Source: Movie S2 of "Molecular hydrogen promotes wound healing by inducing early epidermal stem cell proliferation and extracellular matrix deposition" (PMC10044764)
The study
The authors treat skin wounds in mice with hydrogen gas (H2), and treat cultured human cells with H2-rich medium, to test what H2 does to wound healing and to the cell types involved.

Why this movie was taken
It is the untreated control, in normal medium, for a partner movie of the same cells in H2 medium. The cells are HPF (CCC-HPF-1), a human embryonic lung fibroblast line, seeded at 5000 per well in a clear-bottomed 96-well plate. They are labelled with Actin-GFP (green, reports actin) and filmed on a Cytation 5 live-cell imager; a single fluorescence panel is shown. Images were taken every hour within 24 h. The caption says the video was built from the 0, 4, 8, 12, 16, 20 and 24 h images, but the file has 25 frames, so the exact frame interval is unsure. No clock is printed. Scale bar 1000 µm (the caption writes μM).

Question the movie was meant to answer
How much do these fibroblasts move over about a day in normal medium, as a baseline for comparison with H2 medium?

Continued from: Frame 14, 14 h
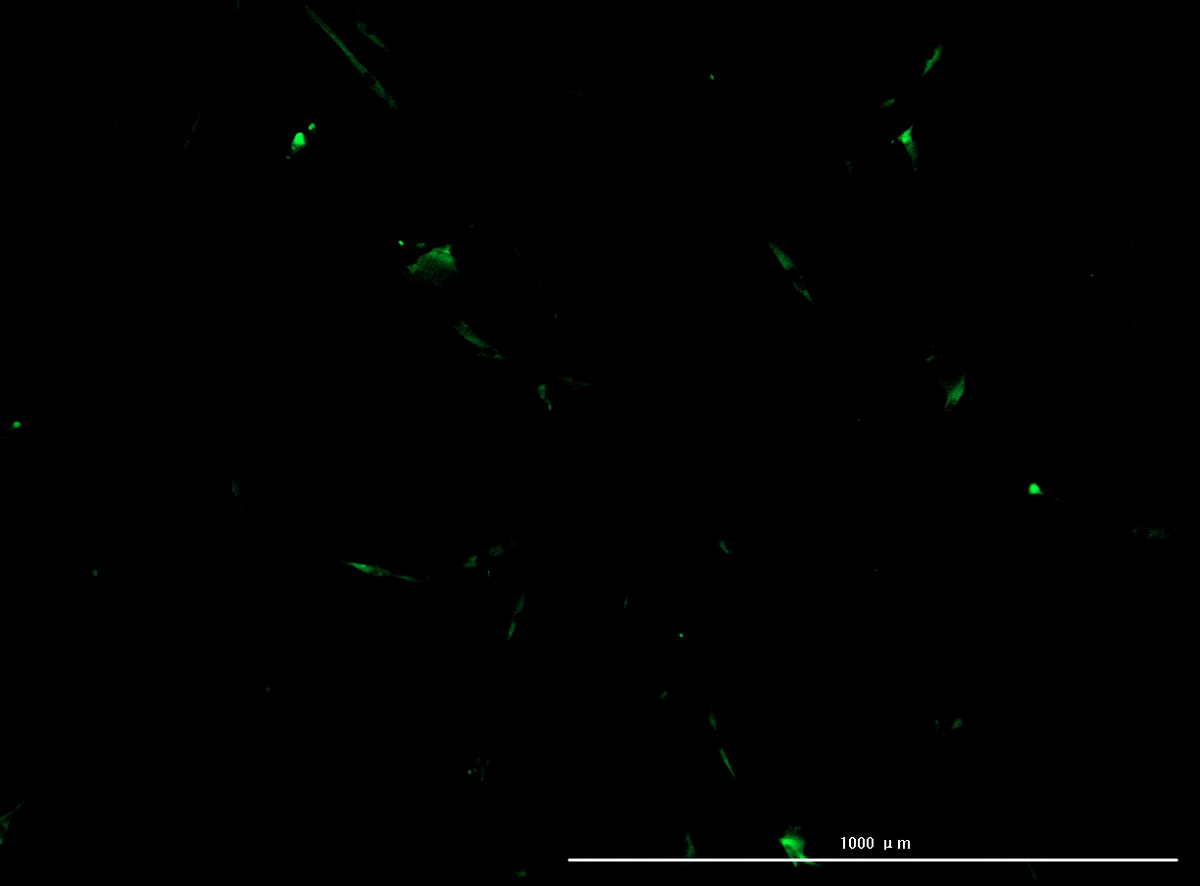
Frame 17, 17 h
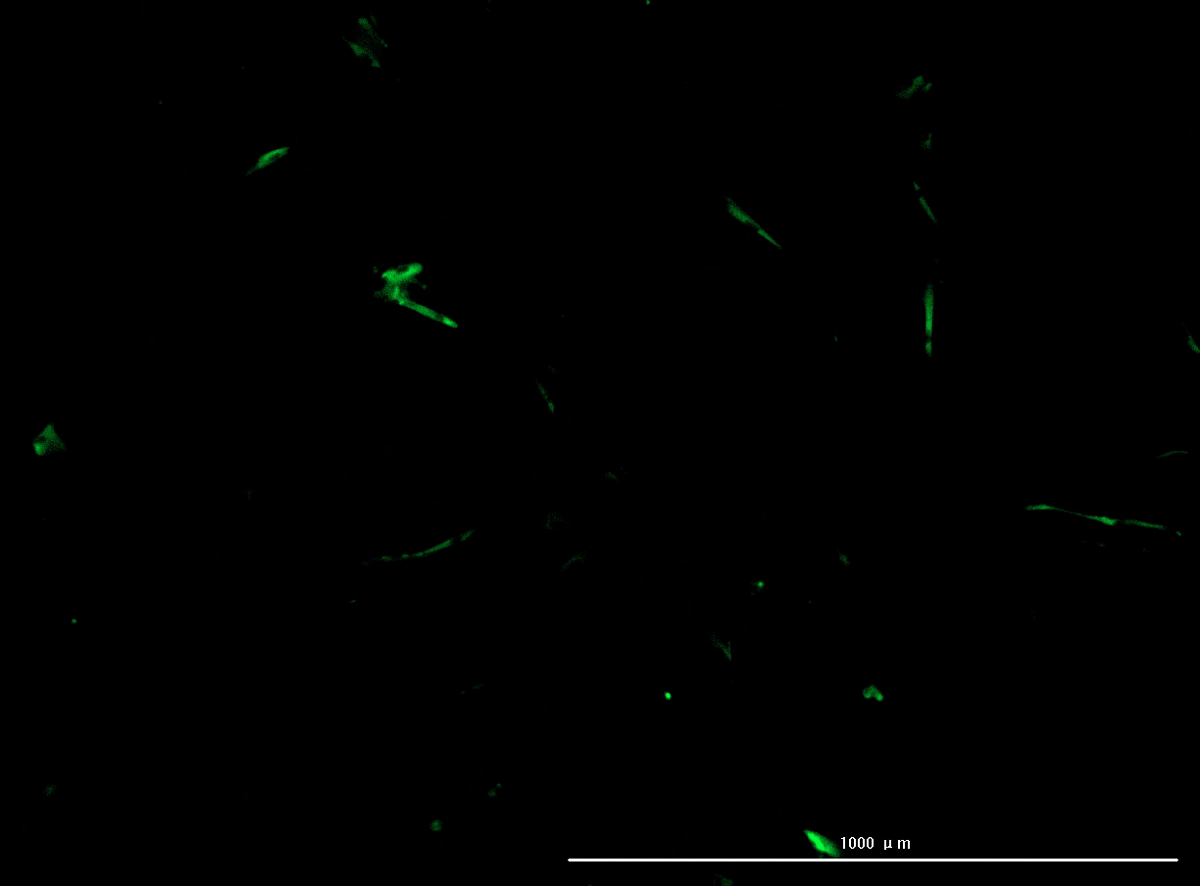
The fibroblasts are still alternating contraction with extension, and several now turn this into sustained travel. The compact cell at right re-extended within two hours into a thin process-bearing shape spanning about 250 µm. That argues against lasting mitotic rounding, although part of this length may belong to the faint neighbour it reached. The broad cell above it narrowed into a spindle and advanced steadily, about 125 µm in three hours, while a cell entering at far left covered about 110 µm in two hours and spread into a triangle. Their different directions rule out drift.

The spindle below the ragged upper cell crawled about 100 µm toward it, and they now touch or overlap. Both look narrower and brighter, probably from contraction on contact, though crossing could look alike. The bright upper-left cell elongated, moved one way, then apparently reversed by about 120 µm in an hour, fast enough to leave its identity uncertain. The rounded-then-respread upper-right cell faded among dim neighbours, so its division remains unproven.

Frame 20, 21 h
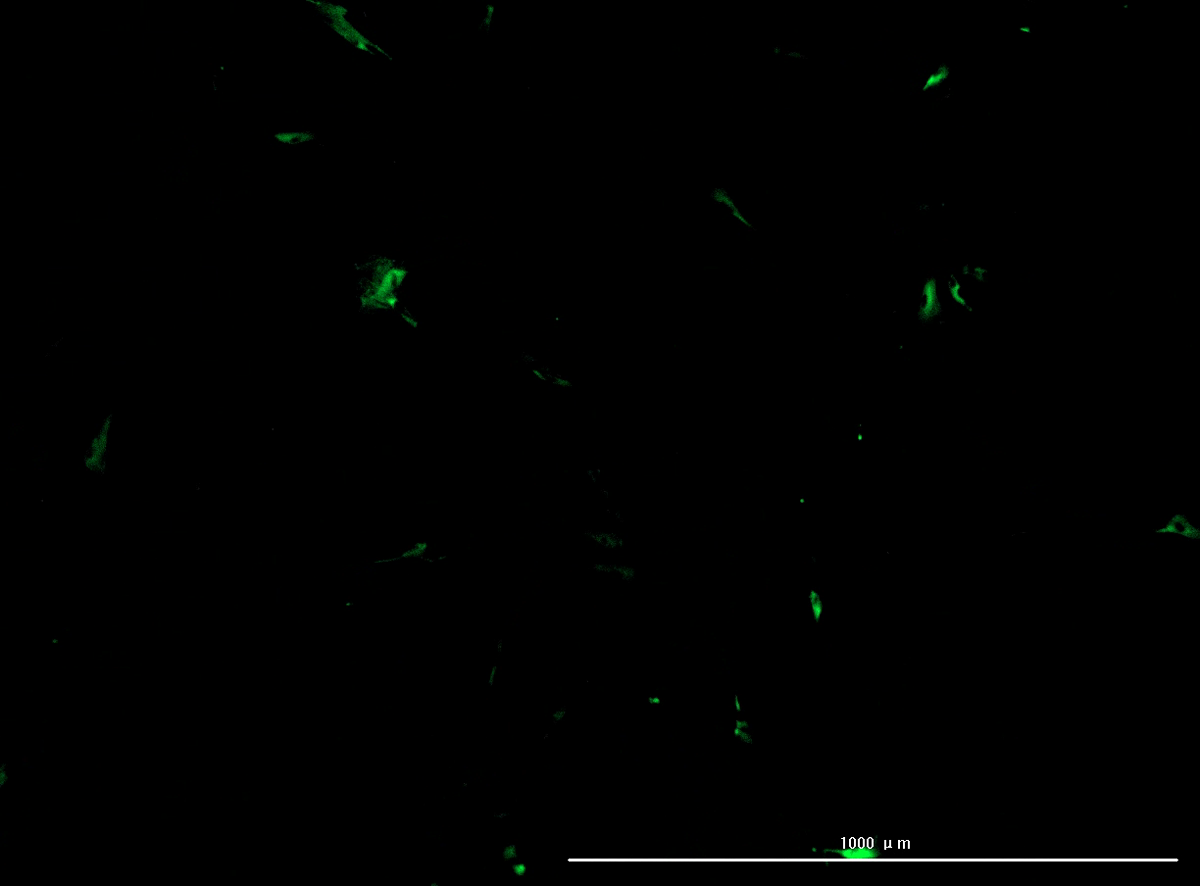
The fibroblasts are still turning stretch into travel by releasing their rears, and contacts appear to reshape that progress. The long cell at right hauled in its trailing end by roughly 200 µm, at a fairly even 65–80 µm from frame to frame, while its body advanced about 120 µm toward the far edge. Such even shortening looks like continued rear retraction rather than one sudden recoil. It then spread into a triangle around a dark oval, probably the actin-GFP-poor nucleus, consistent with myosin II retraction followed by fresh spreading.

The vertical spindle above it shortened while advancing about 60 µm, then broadened and shifted back as a neighbour brightened beside it, which may be contact-induced repolarisation. At the upper-left contact, the spindle's arm shrank to a small remnant as the ragged mass splayed out; retraction or crawling into overlap could explain this.

The upper-right cell contracted into a crescent, then re-elongated within an hour, again showing reversible compaction. A compact lower-right cell probably crawled about 170 µm and became a bright spindle, though its dim intermediate stages leave identity uncertain.

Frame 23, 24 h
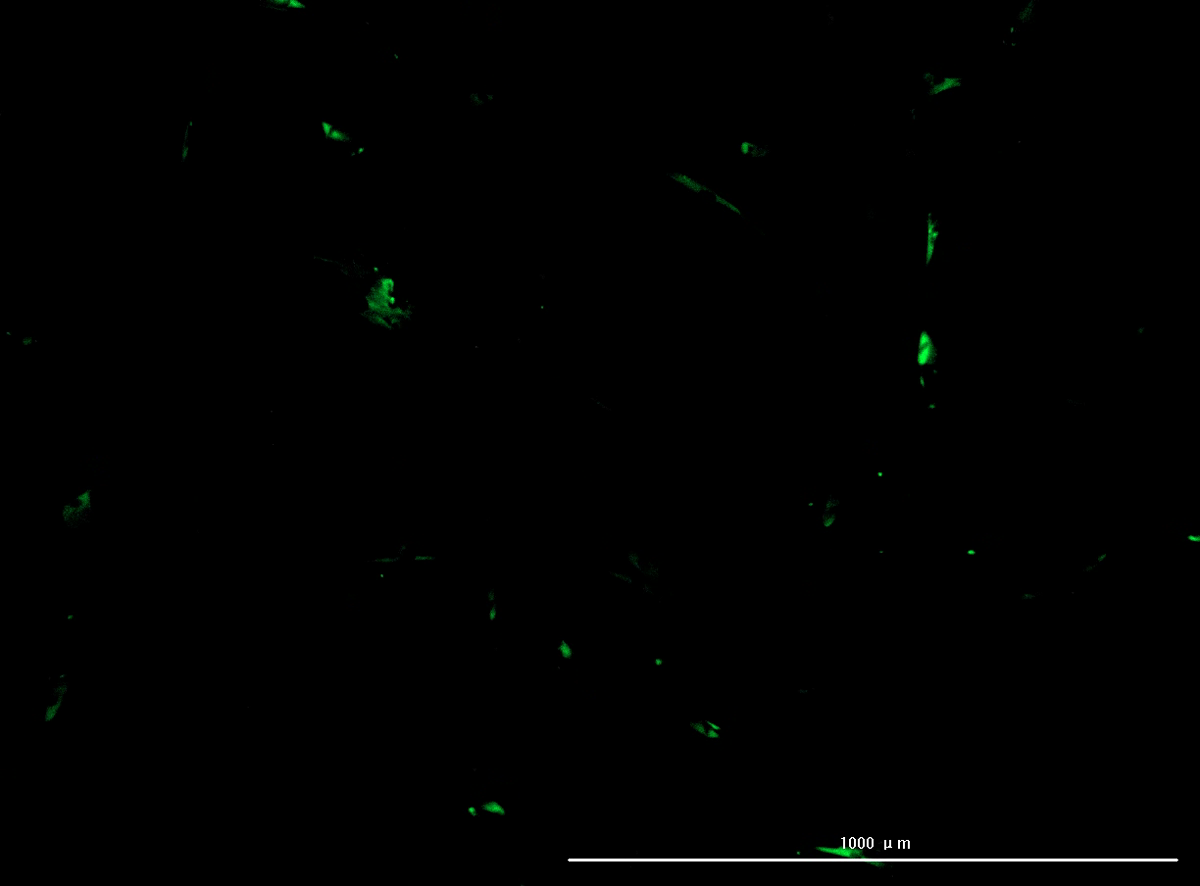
Near the end of the day the fibroblasts are still crawling individually, and the clearest pair now separates after close approach. The vertical cell at right backed away steadily by about 85 µm and contracted into a bright body, while its neighbour fragmented in signal, moved about 95 µm the opposite way and re-elongated. Their gap grew from roughly 45 to 180 µm, strengthening my contact-repolarisation reading and fitting contact inhibition of locomotion.

The far-left cell narrowed into a bright spindle, then respread as a broad cell about 105 µm from its start, probably by rear contraction followed by new protrusion. The lower-right spindle travelled about 140 µm, at up to 60 µm per hour, but shrank and dimmed, so movement alone does not show health.

Near the lower edge, a rounded cell about 25 µm wide, with a smaller body attached, became a spindle about 50 µm long within an hour; a separate body about 15 µm across then lay beside it. Their unequal sizes suit a fragment or a small neighbour better than a pair of daughters, and mitosis remains unproven. This baseline is therefore motile but intermittent, varied and without a shared direction; it cannot by itself show what H2 changes.

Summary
Fibroblasts crawl by pushing out actin-rich protrusions, gripping the substrate and releasing and pulling in their rears, probably with myosin II. At 0 h these cells were spread and polarised in many directions. Through 2 h they mostly reshaped in place, extending and withdrawing processes. By 3–4 h front extension and rear release produced net travel: two bodies at the lower centre moved apart until their centres lay about 400 µm from each other, and one very long structure resolved into two separating bodies. Between 4 and 8 h a few cells moved about 140–165 µm and some contracted. Many broad, dim cells also disappeared from view, but they kept their contrast until the background fell below the display's black level, so this is probably largely a display effect; faded cells cannot be counted as dead or lost. From 11 to 24 h the brighter cells alternated between contraction and respreading, travelling intermittently. A long cell at right pulled in its rear by roughly 200 µm by 21 h, and a close pair at right separated by 24 h and moved further apart in the last frames. Movement stayed individual, with no shared direction. No division was confirmed.

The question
The movie answers this partly. In normal medium these fibroblasts are motile but uneven: some barely shift, while active ones move about 50–170 µm over three frames, with single steps up to about 75–80 µm per hour if frames are hourly. The 3, 4 and 8 h frames show travel emerging, and those from 17 to 24 h show it persisting. Neighbours moving differently argues against stage drift. If every frame is one hour, the 25 frames span exactly 24 h and the later labels run up to two hours ahead. A population mean speed or 24 h displacement cannot be given: dim cells are clipped, identities become uncertain, and estimates favour bright, mobile cells. In the H2 partner movie the background falls more slowly and broad cells stay visible, so visible cell number or area cannot be compared directly. Any H2 effect needs unscaled images of both, tracked identically.

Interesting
1. Cells sometimes separate after contact or close approach, most clearly the right-hand pair at 21–24 h and the lower-centre pair at 2–4 h, which suggests contact inhibition of locomotion, known in embryonic fibroblasts (PMC4761371). Confidence is moderate for the right-hand pair, lower for the other (a missed division is possible), and low as a general rule: the upper-left pair may have overlapped, and unlabelled neighbours may be present. Track many collisions with a label on every cell at minute intervals, comparing direction changes with those of isolated cells.

2. Visible cells look compact and few after 4–8 h. Clipping of thin, dim regions probably explains much of this, since signal above background held through 3 h and the brightest cells stayed bright; a few cells did contract and respread. Whether light stress or detachment adds to it is unknown. Reanalyse raw images with one fixed scale, add a viability dye, and include wells imaged only at the start and end.

3. Round bodies about 20–30 µm wide appear for single frames, and some clearly respread within about an hour without clear paired daughters (before 14 h and 24 h). This could be non-mitotic rounding driven by cortical tension, or missed division. Confidence is low. A histone marker with faster imaging would separate these, and ROCK inhibition would test contractility.

